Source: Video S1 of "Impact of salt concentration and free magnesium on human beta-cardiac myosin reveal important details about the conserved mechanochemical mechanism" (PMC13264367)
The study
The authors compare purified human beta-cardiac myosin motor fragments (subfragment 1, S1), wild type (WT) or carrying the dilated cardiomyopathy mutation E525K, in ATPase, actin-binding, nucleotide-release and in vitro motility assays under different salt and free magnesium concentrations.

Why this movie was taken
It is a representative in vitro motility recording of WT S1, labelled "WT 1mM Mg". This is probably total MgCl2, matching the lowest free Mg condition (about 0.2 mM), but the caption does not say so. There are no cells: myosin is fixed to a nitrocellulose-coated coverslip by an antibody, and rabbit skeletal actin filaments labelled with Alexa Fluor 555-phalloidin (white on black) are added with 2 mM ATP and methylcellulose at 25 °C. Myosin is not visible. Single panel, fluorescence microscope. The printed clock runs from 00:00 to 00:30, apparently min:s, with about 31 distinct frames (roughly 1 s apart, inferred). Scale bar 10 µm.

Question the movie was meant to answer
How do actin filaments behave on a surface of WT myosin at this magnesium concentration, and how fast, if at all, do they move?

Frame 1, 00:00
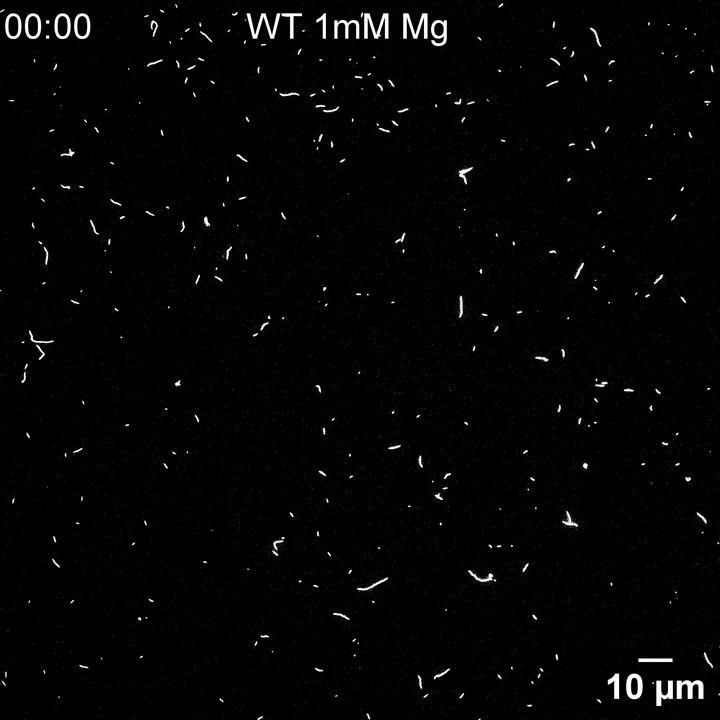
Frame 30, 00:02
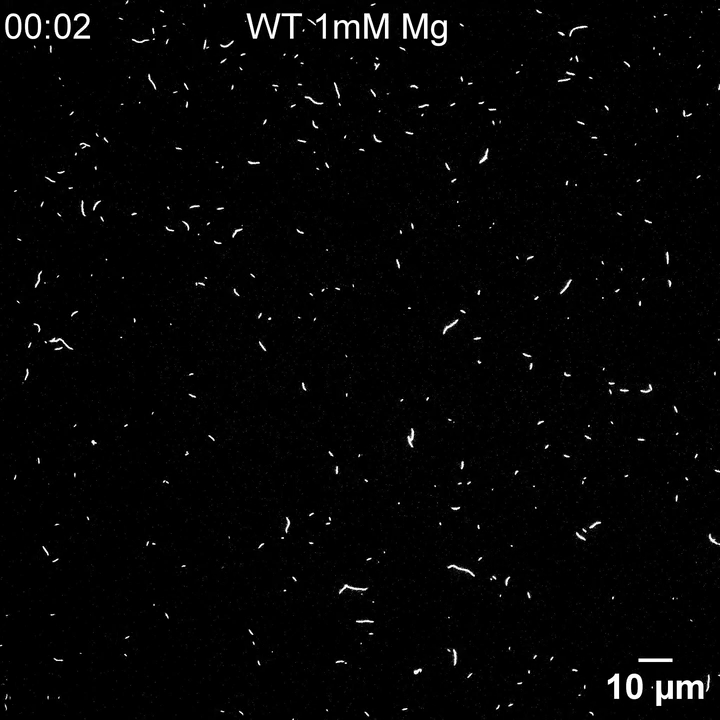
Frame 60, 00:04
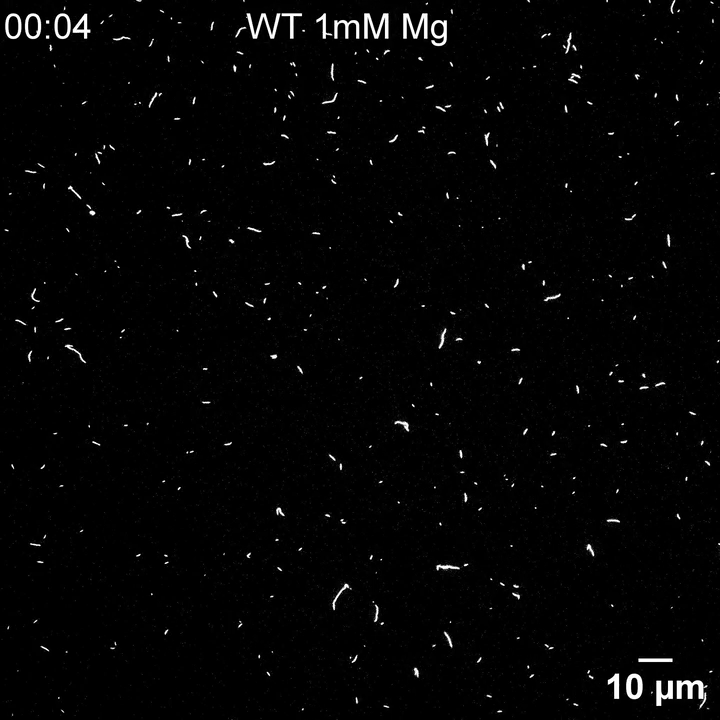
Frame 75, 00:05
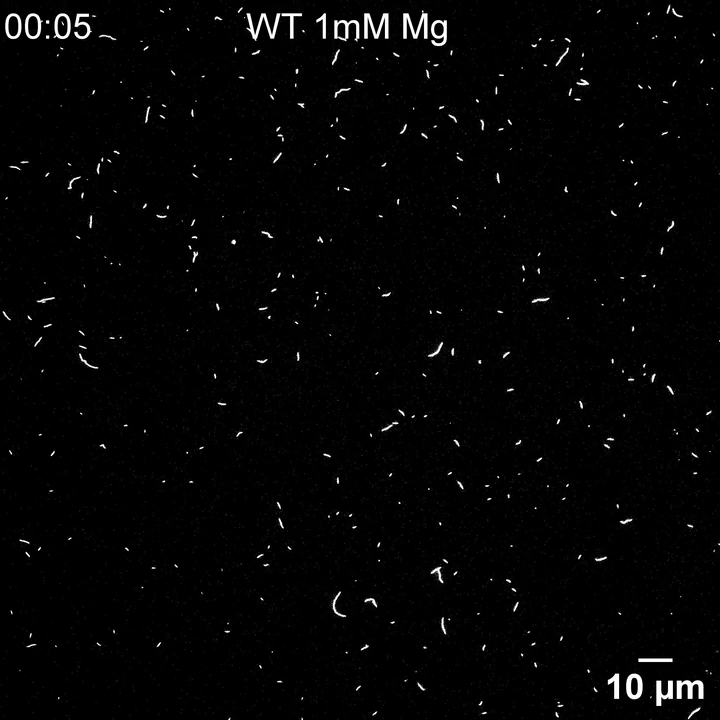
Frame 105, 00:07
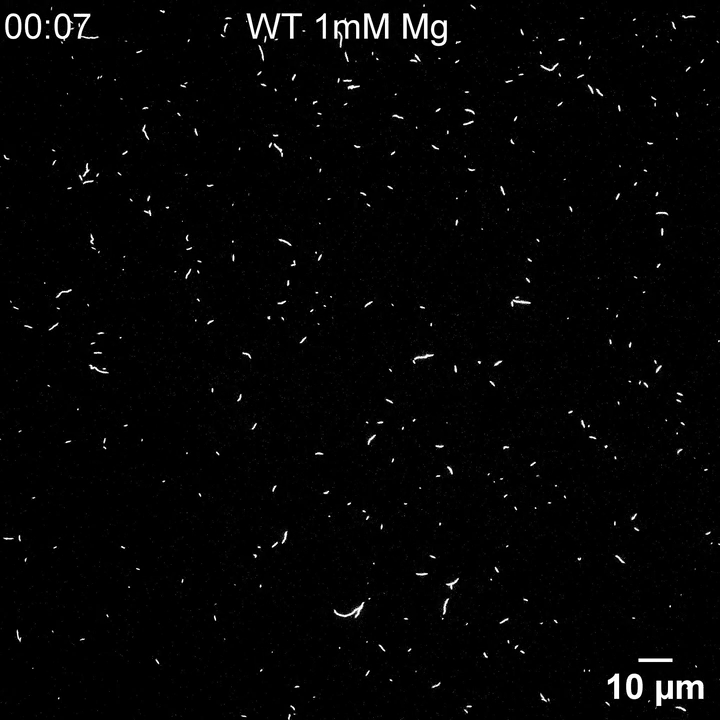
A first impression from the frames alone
Gliding turns a few long filaments into many short ones within 30 s, while total visible actin length stays the same. Seen: separate filaments rise from about 280 to 365, those of 4 µm or more fall from about 33 to 8, and summed visible length stays near 650 µm. Four long filaments are each replaced by pieces matching their length or brightness. Inference: the heads tear actin while propelling it, so the substrate changes during the assay. Known: surface myosin can fragment gliding actin (PMC7948409), so the novelty is the rate at this magnesium level. Light damage to labelled actin, or exchange with solution, could contribute.

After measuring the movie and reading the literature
Actin filaments break apart while heart myosin slides them
In all four recordings (one per condition) the long actin filaments disappear within 30 seconds, with breaks seen directly in the two normal-myosin ones; shortening is no slower where gliding is slow, but whether motor strain or lamp light does the breaking is untested.

The cause of breakage cannot be settled here: no movie lacks ATP or varies the light. What can be settled is that filaments break.

In the WT 1 mM movie, filaments of 4 um or more fall from about 22 to 3-5 in 30 s at all three thresholds. The count rises at two of the three, and summed length ranges from unchanged to -29%. Away from the edges, 153 filaments become 209 while summed length stays at 362 and 359 um. At least four of the ten longest candidates I viewed are convincing breaks, such as a 9.5 um arc becoming three pieces; at least one is a crossing. No filament of 4 um or more arrived or left without a link, and short arrivals (159) did not exceed short losses (180). Exchange with solution therefore does not explain the change.

Crossings do spoil event counting. Played backwards, the same detector finds nearly as many 'splits' in this fast movie (15 vs 7, or 15 vs 9). In the slow WT 10 mM movie the excess is clear, 123 vs 49.

All three other movies lose their long filaments, but only WT 10 mM also gains pieces at roughly kept length (interior 222->309, length 568->511 um). E525K 1 mM gains few (232->242), and E525K 10 mM loses filaments and length (232->142; 361->170 um), so breakage in E525K is inferred.

If propulsion tore actin in proportion to sliding, slow gliding should spare it. It does not: 1/mean length rises 0.0069 per um per s in WT 1 mM at 2.5 um/s and 0.0100 in WT 10 mM at 0.37 um/s. This is one movie each.

Strain from heads that hold on is the best-documented cause for skeletal HMM, with kinking before breaks and faster breakage at low ATP. A test for it within WT 10 mM failed to decide: slow filaments gave 68 splits and fast ones 23, but reversed time gave the same bias, 31 and 9, and the net difference has an interval that includes zero. Damage at a steady rate under the lamp would fit the movies nearly as well.

The source figures on motility, its supplement and the passages read report velocities only. Fragmentation during gliding is published. What is left is a cardiac S1 case and an uncontrolled magnesium comparison, plus a caution that filament length changes during the recording.

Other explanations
1. Light damage to labelled actin (about 35% as main cause; may add to strain). For: shortening per second is similar over an 8-fold range of speed; some fading (E525K 1 mM median peak 249->234). Against: oxygen scavenger present; myosin-driven breakage is well documented. The speed-bias test does not exclude it. The tight clusters of short pieces at the start of the 10 mM movies fit breakage before recording by either cause.
2. Exchange with solution (<5% in WT 1 mM and WT 10 mM): no unlinked filament >=4 um arrives or leaves, and arrivals do not exceed losses (159 vs 180; 394 vs 440). In E525K 10 mM, losses (831) exceed arrivals (699), so detachment or fading matters there.
3. Bleaching below threshold making gaps (<10% in S1): mean filament intensity 189->184 and length loss at three thresholds, with pieces moving apart.
4. Crossings resolving (<10% for the net change): reversed counts equal about 40-70% of forward ones in most settings, and equal or exceed them in some; this spoils event counting, but cannot produce net loss of long filaments with kept length unless initial overlap was greater, which the visible breaks argue against.
5. More residual dead heads in one preparation: would mimic a magnesium effect; one movie per condition cannot tell.

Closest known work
Nearest: PMC4995457 (passages read): skeletal HMM gliding; filaments fragment stochastically after ATP; final length falls with head density and rises with ATP; over 90% break within 60 s at 0.05 mM ATP; kinks precede breaks, attributed to strongly bound heads and buckling. Same: breakage during gliding. Differs: skeletal HMM, ATP and density varied, not Mg.
PMC7948409 (passages read): filament number rises with time without gelsolin, attributed to motor forces; smallest pieces detach or are missed. Same observation; HMM, 1 mM ATP, no Mg series.
PMC11445438 (passages read): phototoxicity raised as a possible contributor to long-term decline.
PMC3545444 and PMC3662761 (search abstracts only): myofilament breakage of membrane-bound actin; free Mg slowing myosin-5b gliding.
Left as new: a human cardiac S1 case, and breakage not sparing slow gliding at high Mg, untested as to cause.

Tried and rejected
First tracker returned nothing and was rewritten. Automatic split counts as a rate in the 1 mM movies and E525K 10 mM were rejected because reversed counts are as large in some settings. The claim that slow or stalled filaments break more, in my first draft, was withdrawn as evidence: the reversed control is equally biased and the net difference has an interval that includes zero. In E525K 10 mM it was 18 vs 4 forward, 8 vs 7 reversed, from only 22 events. A mixed forward/reversed gallery of WT 10 mM events showed clean splits and also touching filaments; I did not score it. A lamp-profile test was unusable: brightness is clipped and varies only about 5-15% over the field. Constant total length was rejected as a general statement.

